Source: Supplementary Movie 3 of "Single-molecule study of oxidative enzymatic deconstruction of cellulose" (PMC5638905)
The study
The authors use real-time atomic force microscopy (AFM) in liquid to watch single cellulose-degrading enzymes on cellulose nanocrystals fixed on graphite. They study lytic polysaccharide monooxygenases (LPMOs, oxidative enzymes from the fungus Neurospora crassa) and a hydrolytic cellulase, CBH I.

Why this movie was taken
It belongs to the single-molecule analysis of the C1-oxidizing LPMO NcLPMO9F (average height about 1.5 nm), with ascorbic acid as reductant. There are no cells and no fluorescence: grey level is AFM surface height, normally brighter for higher. The long rod is a nanocrystal, with a top surface and side walls, lying on graphite, to which enzyme can also bind. Circles and crosses are the authors' annotations. The movie's key is not given; in the related figure, magenta marks enzymes present initially, green adsorbing and yellow vacated positions, but the movie's colours may mean something else. Single panel; 14 frames, 0 to 9 min 30 s by the printed clock, roughly 44 s apart. Scale bar 10 nm.

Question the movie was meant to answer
How do individual LPMO molecules behave on the nanocrystal over time, where are they found, and for how long?

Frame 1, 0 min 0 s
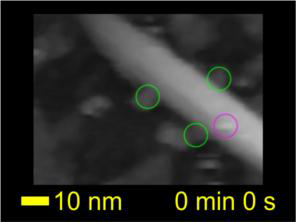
The system is a fungal enzyme, NcLPMO9F, on a rod of crystalline cellulose, whose tightly packed chains resist hydrolytic cellulases. From other work, LPMOs meet such surfaces with a flat face that carries a copper ion (PMC5798298). Ascorbic acid reduces the copper, which then uses O2 or H2O2 to oxidize C1 of a glucose unit and break the chain in place, without the processive sliding of a cellulase such as CBH I. NcLPMO9F has no separate cellulose-binding module (PMC8612270), so this face must do most of the holding. The resulting nicks can give cellulases new points of attack. AFM reports the enzyme's height and position, not the oxidation itself.

The enzyme is already present: the authors' companion movie (Supplementary Movie 4) includes this crystal and puts this scan about 3.5 min after LPMO was added. Four molecules are marked on an unbroken nanocrystal. One is a raised spot on the top face, near one long edge. The other three are low bumps along the flanks, where they may touch both the side wall and the graphite. Small compact or streaked bodies on the graphite are probably more enzyme, the streaked ones perhaps loosely held. The broad, low lobes are probably not, because similar ones were there before enzyme was added.

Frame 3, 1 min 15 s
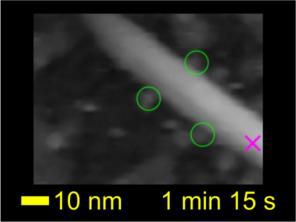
NcLPMO9F is turning over quickly on top of the crystal, with each visit lasting less than the gap between one or two scans. The enzyme seen at the start had left by 45 s, when a similar raised spot sat about 8 nm further along the same face. That spot is now gone too, its site crossed out. This could be one molecule hopping or one leaving and another landing; the scans are too slow to tell, and the tip may also dislodge enzyme.

Enzymes at the side walls appear to stay longer: two marked sites persist throughout, while a third, on the opposite flank, was vacated and a new one marked about 8 nm away. Contact with both wall and graphite might hold them.

Marks of one kind follow enzyme on the top face and marks of the other kind follow enzyme at the flanks, with crosses for vacated places, the same pattern as in the authors' companion movie of this crystal. The crystal shows no break, so brief binding here causes no visible erosion.

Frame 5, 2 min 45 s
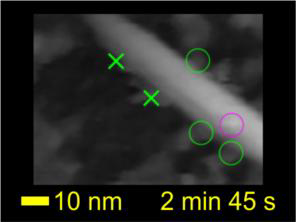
NcLPMO9F keeps exchanging at the cellulose, now more at the side walls than on top. No enzyme is marked on the top face at 2 min, but by 2 min 45 s one appears as a raised spot about 10 nm from the last vacated top site. A new landing and a returning molecule would look the same.

Side-wall binding is less uniform than I suggested: one molecule is marked there only at 2 min and then crossed out, while its neighbour, present since the start, has also left. Faint streaks beside that second site could be enzyme still moving there. Two other wall sites stay occupied, so stays range from under two scan gaps to nearly three minutes.

A new wall site is marked a few nanometres from where a particle had been on the graphite, so enzyme may reach the wall by moving along graphite as well as from solution. Several other graphite particles have gone, suggesting weak binding there. The crystal remains unbroken.

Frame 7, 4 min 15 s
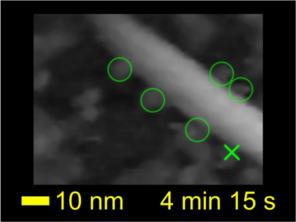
NcLPMO9F now occupies the side walls more than the top face. The enzyme seen on top at 2 min 45 s was gone by the next scan, and no other is marked there since. Enzymes on the walls have meanwhile risen from three marked to five, although all three original occupants were crossed out along the way. One of those had been there from the start, so it stayed at least 2 min 45 s.

Enzyme has returned to within about 3 nm of three recently vacated wall sites, two of them by 3 min 30 s. Such refilling suggests favoured spots, perhaps exposed chain faces or a wall-graphite pocket, but a molecule briefly missed in one scan would look the same. On the opposite flank, a departure and a new mark about 10 nm along could again be a hop or an exchange.

A cluster, probably enzyme, has built up on the graphite, so binding there is not only fleeting. The crystal shows no visible break.

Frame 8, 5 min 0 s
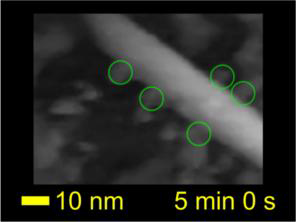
NcLPMO9F holds its places on the side walls through this interval: all five marked molecules are still within about 2 nm of where they were, with no new departure or arrival marked. This is the first quiet scan after a run of exchanges, and it favours enzyme docked at fixed spots over steady sliding along the wall, although a swap at the same spot between scans would go unseen. The wall site vacated by 4 min 15 s has not been marked as refilled.

The top face still has no marked enzyme. A small raised patch near the paired wall molecules could be a new landing, but the authors did not mark it and it is too weak to call.

Enzyme on graphite stays mobile. The cluster has broken into streaked bodies, so it was less stable than I suggested, and two compact particles, probably LPMO, now lie within several nanometres of the occupied wall. They could supply the wall, but neither has been seen to reach it. The crystal remains unbroken.

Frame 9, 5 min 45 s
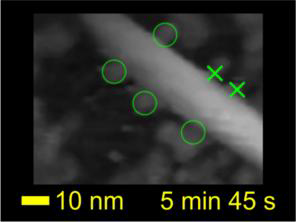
NcLPMO9F exchanges on one side wall while holding its places on the other. The two molecules bound about 10 nm apart are both crossed out, having stayed through at least the previous two scans, while a new one is marked roughly 22 nm away along the same flank. It probably came from solution or graphite, although a long hop by one of the pair cannot be ruled out. The paired loss may be chance or tip disturbance. A small body now lies on graphite about 5 nm from one vacated site, possibly a molecule that stepped off the wall.

On the opposite wall two of the three molecules shift by about 2 nm in the same direction as the crosses, which fits stage drift rather than sliding along cellulose. The middle one shifts about 3 nm in a different direction, so it may have moved a little or been replaced.

The faint patch on top is no longer in place, and a similar one lies several nanometres along, also unmarked; neither is firm evidence of landing. On graphite, the streaked bodies have largely dispersed and a compact particle has appeared. The crystal remains unbroken.

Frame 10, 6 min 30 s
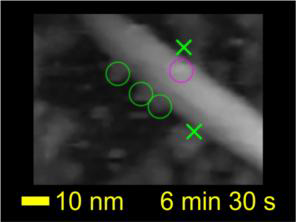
NcLPMO9F has returned to the top face: a distinct raised spot is marked near one edge, the first there since 2 min 45 s. The adjoining wall is now empty of marked enzyme, and its latest arrival apparently lasted only one scan. The cross for that loss lies about 8 nm along the wall from where the enzyme was marked, and about 8 nm from the new top spot. The enzyme may have moved along the wall and then onto the top, or left while another landed from solution.

On the opposite wall, a molecule marked since at least 4 min 15 s has left, and one neighbour has barely moved. Two sites about 8 nm apart now flank the middle molecule's former position; it may have shifted about 3 nm beside a newcomer, or been replaced. This weakens the case for fixed docking.

Fresh streaks on the graphite suggest enzyme still moves there. The crystal shows no break.

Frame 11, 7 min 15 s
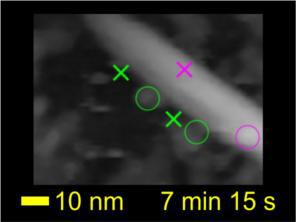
NcLPMO9F makes another brief visit to the top face: the molecule seen there at 6 min 30 s is crossed out, so that stay lasted less than two scan gaps, while a distinct raised spot is newly marked about 33 nm away, near the opposite edge. That distance makes a fresh landing likelier than a hop, though neither was seen.

On the occupied wall, the outermost molecule has left. Its place was marked in every scan from 3 min 30 s to 6 min 30 s, so it stayed about 3 min if it was one molecule throughout, the longest completed stay so far. A new mark lies within about 1 nm of the wall site vacated a scan earlier, again fitting a favoured spot, or a molecule missed once. Of the pair, one is lost and one mark remains about 3 nm along, probably partly drift. The cross for the loss sits nearly 7 nm from the last mark; this second mismatch weakens my earlier use of a displaced cross as evidence of movement.

The opposite wall has no marked enzyme. Streaks on graphite have rearranged, and the crystal remains unbroken.

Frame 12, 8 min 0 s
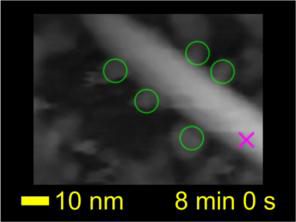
NcLPMO9F is loading back onto both side walls: marked wall molecules rise from two to five, with no wall departure marked. The top face empties again, as the spot seen at 7 min 15 s is crossed out and its bump has faded, another stay shorter than two scan gaps.

On the wall that had lost its enzyme, two molecules are now marked about 11 nm apart, much like the spacing of the pair lost at 5 min 45 s. On the other wall, enzyme is back within about 2 nm of the outermost site vacated one scan earlier. Both fit favoured docking spots, though for the second a missed detection is possible. Smeared material on graphite about 8 nm from it could be a supply, but no transfer was seen.

The middle wall molecule has held position, allowing for drift of about 1 nm; its neighbour sits about 2 nm off, shifted or replaced. A faint unmarked bulge between them is too weak to call. The crystal remains unbroken.

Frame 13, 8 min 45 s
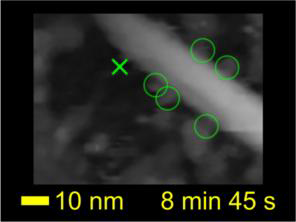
NcLPMO9F still fills five marked places on the side walls, with one loss balanced by one gain. The outermost molecule on the more crowded wall is crossed out, so its return lasted under two scan gaps; the smear on graphite beside it has gone too, leaving no sign of a transfer. On the same wall, two molecules about 6 nm apart now flank the middle molecule's former position. As at 6 min 30 s, that could mean a small shift plus a newcomer, or replacement by two arrivals. The repeat suggests a stretch where enzyme docks at closely spaced spots.

The opposite pair persists with spacing near 11 nm and shifts about 2 nm in the same direction as the crystal and graphite, which drift nearly 4 nm, so its displacement is mostly drift. The farthest molecule on the crowded wall is different: it ends about 7 nm away and closer to the wall. The roughly 3 nm left after drift could be a real step or a replacement.

The top face has no marked enzyme, consistent with briefer binding there. The step along the crystal's edge follows a scan line, so it is probably a scanning jump rather than removed cellulose.

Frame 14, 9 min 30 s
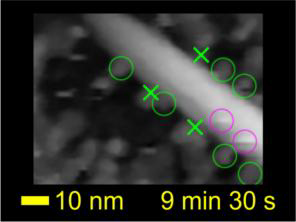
NcLPMO9F reaches its highest marked load, eight molecules against five, as arrivals outpace losses. Two raised spots are newly marked on the top face, about 11 nm apart near one edge, the first time two are marked there at once. Each spot ends abruptly along a scan line, so enzyme may have been pushed off mid-scan or part of the shape may be a scanning artefact. This scan also has much stronger contrast than the others, so the extra relief on the graphite cannot be read as newly bound enzyme.

The side walls lose three and gain four. On the crowded wall, one molecule of the close pair and the farthest one leave, while two arrive about 11 nm apart farther along, and another lands about 3 nm from the outermost site vacated a scan earlier, after allowing for drift. The opposite wall loses one and gains one. The two survivors shift about 2 nm in broadly the same direction as the crystal, favouring a fixed hold over sliding, though replacement at the same spot is possible.

Overall, the top visits that ended lasted under two scan gaps, while some wall places stayed occupied for minutes. The rod remains unbroken, so this binding, whose chemistry AFM cannot see, caused no visible fragmentation.

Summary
NcLPMO9F binds crystalline cellulose reversibly. From other work, its flat copper face rests on the substrate, and ascorbic acid primes the copper to oxidize C1 of a glucose unit and break the chain without processive sliding; in a related N. crassa LPMO, reduction also tightens binding (PMC5798298). At 0 s, about 3.5 min after enzyme was added according to the companion movie (Supplementary Movie 4), one molecule is marked on the nanocrystal's top and three at its side walls. Early top visits are brief, and all three original wall occupants are crossed out by 4 min 15 s, when five molecules occupy the walls. These hold at 5 min 0 s, but two leave one wall together by 5 min 45 s. Enzyme reappears on top at 6 min 30 s and 7 min 15 s, is gone by 8 min 0 s, and the walls refill to five. At 9 min 30 s marked enzyme peaks at eight: six on walls and two on top. Graphite binds probable enzyme too, as small particles, clusters and streaks that come and go. The rod never visibly breaks; AFM does not show the oxidation.

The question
Partly answered. NcLPMO9F molecules bind, stay and leave. More are marked at the side walls than on top in every scan. All five top visits that ended within the movie were marked in a single scan, so each probably lasted under about 90 s. Wall stays range from one scan to about 3 min (3 min 30 s to 6 min 30 s). The companion movie shows the same 14 scans with a clock running only from 3.5 to 10.5 min, so true stays may be up to a third shorter than the printed times suggest. Optical single-molecule imaging of another fungal LPMO found most stays near 14 s and some near 60 s (PMC12699106); the shorter kind would mostly be missed here. Many survivors mainly follow the drift, which argues against steady sliding, but some shift by a further 3 nm or so. Hops cannot be separated from exchange at this scan rate, and the tip may dislodge enzyme. Wall enzyme shows only as low bumps, and some may rest partly on graphite.

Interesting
1. Wall enzyme reappears within about 3 nm of a site vacated just one scan before (3 min 30 s, 4 min 15 s, 7 min 15 s, 8 min 0 s, 9 min 30 s), more often than random placement along the wall would give. The excess fades when older vacancies are included, so a molecule missed for one scan may explain it as well as a lasting docking site at a defect, exposed chain face or wall-graphite pocket. Low to moderate confidence. Faster, drift-corrected AFM, repeated on mica, would separate these.

2. Top landings cluster toward one end of the imaged segment: marks at 0 s and 9 min 30 s lie about 2 nm apart even after drift correction, although not every landing was there. The companion movie shows that this end leads toward the middle of the crystal, away from its tapered tip, and that later top marks often fall on the same stretch. A local defect or a flatter, more accessible face could explain it. Low confidence with so few events; map many landings on several crystals.

3. Marked enzyme doubles from four at 0 s to eight at 9 min 30 s, but this is not a steady rise. In the companion movie the same segment falls to about six and then three in the next two scans, and is back near eight by 19.9 min, four of them on top. The two top molecules of 9 min 30 s are still marked one scan later, so longer top stays also occur. Enzyme may slowly accumulate, or oxidized sites may bind more. Low confidence; image with and without ascorbic acid, and with a copper-site mutant.

